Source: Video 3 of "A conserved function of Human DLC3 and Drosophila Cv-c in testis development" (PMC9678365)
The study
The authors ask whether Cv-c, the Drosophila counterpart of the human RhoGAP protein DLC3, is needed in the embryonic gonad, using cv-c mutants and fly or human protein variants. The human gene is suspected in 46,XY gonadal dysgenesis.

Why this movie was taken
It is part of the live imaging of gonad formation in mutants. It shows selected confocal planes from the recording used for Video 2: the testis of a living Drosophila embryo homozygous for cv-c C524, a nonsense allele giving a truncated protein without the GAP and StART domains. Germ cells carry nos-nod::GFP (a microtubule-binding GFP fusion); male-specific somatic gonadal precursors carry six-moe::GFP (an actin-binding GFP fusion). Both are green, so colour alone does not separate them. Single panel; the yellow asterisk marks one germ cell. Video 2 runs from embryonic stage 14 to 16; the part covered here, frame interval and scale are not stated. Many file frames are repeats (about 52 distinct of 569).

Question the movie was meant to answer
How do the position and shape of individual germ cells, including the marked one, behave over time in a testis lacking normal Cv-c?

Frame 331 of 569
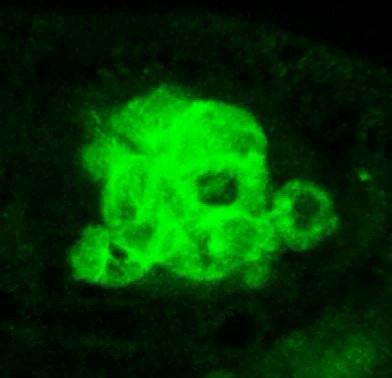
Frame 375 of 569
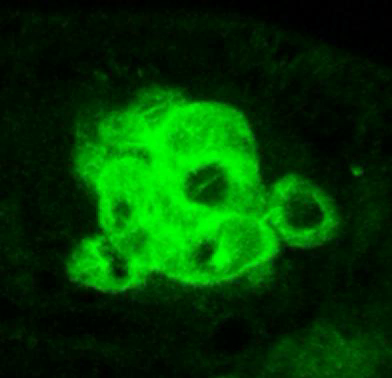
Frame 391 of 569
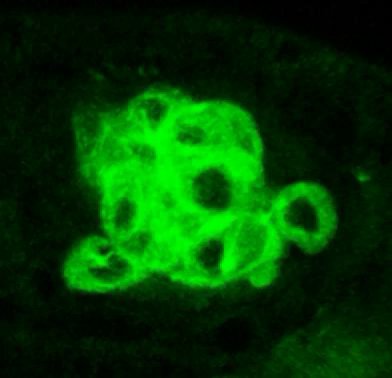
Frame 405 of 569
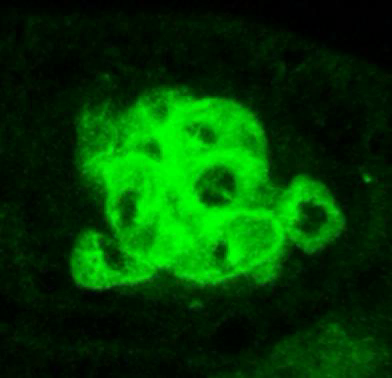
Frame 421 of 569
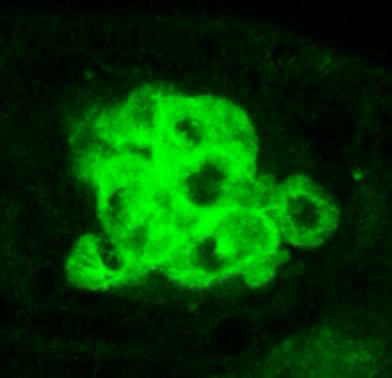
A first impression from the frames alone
Both outlying germ cells come to have their microtubule focus on the gonad-facing side. Seen: in the second cell, streaks radiate from near the middle at 366, then converge on a bright point at or near the gonad-facing corner at 477 and 525-557, as its cleft deepens. The escaped cell shows a bright gonad-facing wedge at 435, loses it (495-509), then shows a radiating focus at 525-541 and a compact one at 557. Known: in earlier migrating Drosophila germ cells, Nod::GFP and the centrosome lie at the rear (cited in the notes). Inference: two cells on opposite sides with mirror-image foci suggest each is polarised outward, which would favour a motile contribution over purely passive squeezing. The focus could instead be set by the remaining cell contact, like a centrosome anchored at an adhesion site, with no migration.

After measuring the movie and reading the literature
Escaping germ cells' microtubule hubs sometimes face gonad
In one mutant fly embryo, each of three germ cells bulging from the testis at some time had its microtubule hub on the side facing the gonad, but one of them later turned its hub away without leaving and another hardly moved, so hub position does not show that the cells are crawling out.

The claim that cells crawl out with their centrosome behind needs a centrosome marker, actin flow, control edge cells and further embryos. None is available here. The one thing the movies can test, whether the bias goes with departure, speaks against it.

In this mutant testis some germ cells bulge or escape. By eye, a microtubule focus faces the gonad at some time in 3 of 3 outlying cells, all in one embryo. In Video 3 the escaped cell has a gonad-side wedge or focus at 435-477 and 525-557; the detector agrees in 5 of 9 time points from 441 on, but only 7 of 20 from 276. Gonad-side brightness was already present when its neck formed, though overlap cannot be excluded. The second cell has its focus on the outer face of the nucleus until about 421 and at the gonad-facing corner later: 12 of 20 time points overall and 5 of 5 from 501.

Video 2 shows the same embryo for about 50 more time points. There the second cell's focus points toward the gonad in only 2 of 24 time points and away in 17, and the cell never departs. At the overlap with Video 3 the projection and the single planes disagree. The escaped cell stays beside the gonad; it did drift out about 8 px in the late Video 3 window, then lost this. From about 1673 it has two foci in 31 of 35 time points, with one on the gonad side in 32 of 35, though other rotations of the series do as well. The third cell scores 34 of 37, but its neck and the gonad edge lie in the measured area.

Migrating Drosophila germ cells carry NOD-GFP minus ends and centrosome at the rear (PMC9473612), so the lead was sensible. Adult male stem cells orient centrosomes to an E-cadherin contact (PMC2930853), and cells leaving a cluster keep E-cadherin at the tail (PMC7479147). I favour a focus held near the remaining contact or neck (about 40%, inferred), with packing of cytoplasm around the nucleus close behind (25%). Motile polarity (15%) and overlap with the bright gonad (15%) remain open.

The paper's text passages and Figures 3, 4 and 6 report extrusion, blebs, lost E-cadherin and erratic migration, not focus position. What is left as new is small: gonad-side foci in a few outlying cells of one embryo, with mechanism untested. Several mutant testes with centrosome and membrane labels would settle it.

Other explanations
1. Geometry (about 25%): the focus lies where cytoplasm gathers, in the neck or corner, or beside a displaced nucleus. For: strongest foci sit in necks; in cell 1 the nucleus is displaced outward at most time points from 486; cell 2's focus follows its changing nucleus and shape. Against: cell 2's focus was outside a gonad-side nucleus before 421.

2. Outward migratory polarity, centrosome at the rear (about 15%). For: NOD-GFP minus ends and centrosome lie at the rear in migrating Drosophila germ cells (PMC9473612); the source paper reports blebs and erratic migrating behaviour; and in exactly the late Video 3 window (Video 2 1313-1433) cell 1's distance from the gonad centroid rises 1.06 px per time point, about 8 px. Against: that gain is lost by 1448-1553 (112.5 to 106.7 px mean) with x near constant, so it may be gonad shape or drift; cell 2 turns its focus away and does not leave. Stalled polarity is not excluded.

3. Overlap, focal plane or somatic moe::GFP near the gonad (about 15%). For: one colour, bright gonad beside the cells, cell 3 peaks on its edge. Against: in cell 1 foci indent the nucleus and radiate streaks.

The remaining 5% is left for other causes.

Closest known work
Nearest opened: PMC9473612. Same: Drosophila germ cells, NOD-GFP, polarised minus ends and centrosome at the rear. Differs: earlier, migrating cells. Left as new: only that outlying cells of one mutant testis can show gonad-side foci after coalescence, with no lasting travel in the best-followed cell.

PMC7479147 (opened): germ cells leaving a cluster have rear contractile F-actin foci at the last tether and E-cadherin at the tail. Differs: actin and E-cadherin markers, earlier stage, cells move off.

PMC2930853 (opened): adult male germline stem cells orient centrosomes to the E-cadherin junction with the hub. Differs: adult niche contact.

PMC4391501 (Baz and centrosome orientation) and PMC1885258 (live gonad formation): abstracts only.

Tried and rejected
Watershed in Video 3: did not isolate cell 2 and often not cell 1; replaced by hand-placed circles, which clip cell 1. Half-cell brightness in cell 1: gonad side brighter in nearly all time points, rejected because gonad glow gives the same sign. Foci depth: outermost ring held 63 of 216 foci in control (29% of area) and 50 of 138 in mutant (30% of area): no sign of a general inward bias in either, but somatic signal is included and cells are unresolved. Early top peaks of cell 1 in Video 2 (998-1298): none qualifies as a gonad-side focus in 21 time points, against the early bias seen by eye. Rotation test of the late series is not unique to the gonad direction. Cell 3 count of 34 of 37 not taken as proof because the neck and gonad edge lie inside the circle. Upper-right bulge with two foci not used: cell borders unclear.
Correction to my first draft: cell 2 count in Video 3 is 12 of 20, not 13.

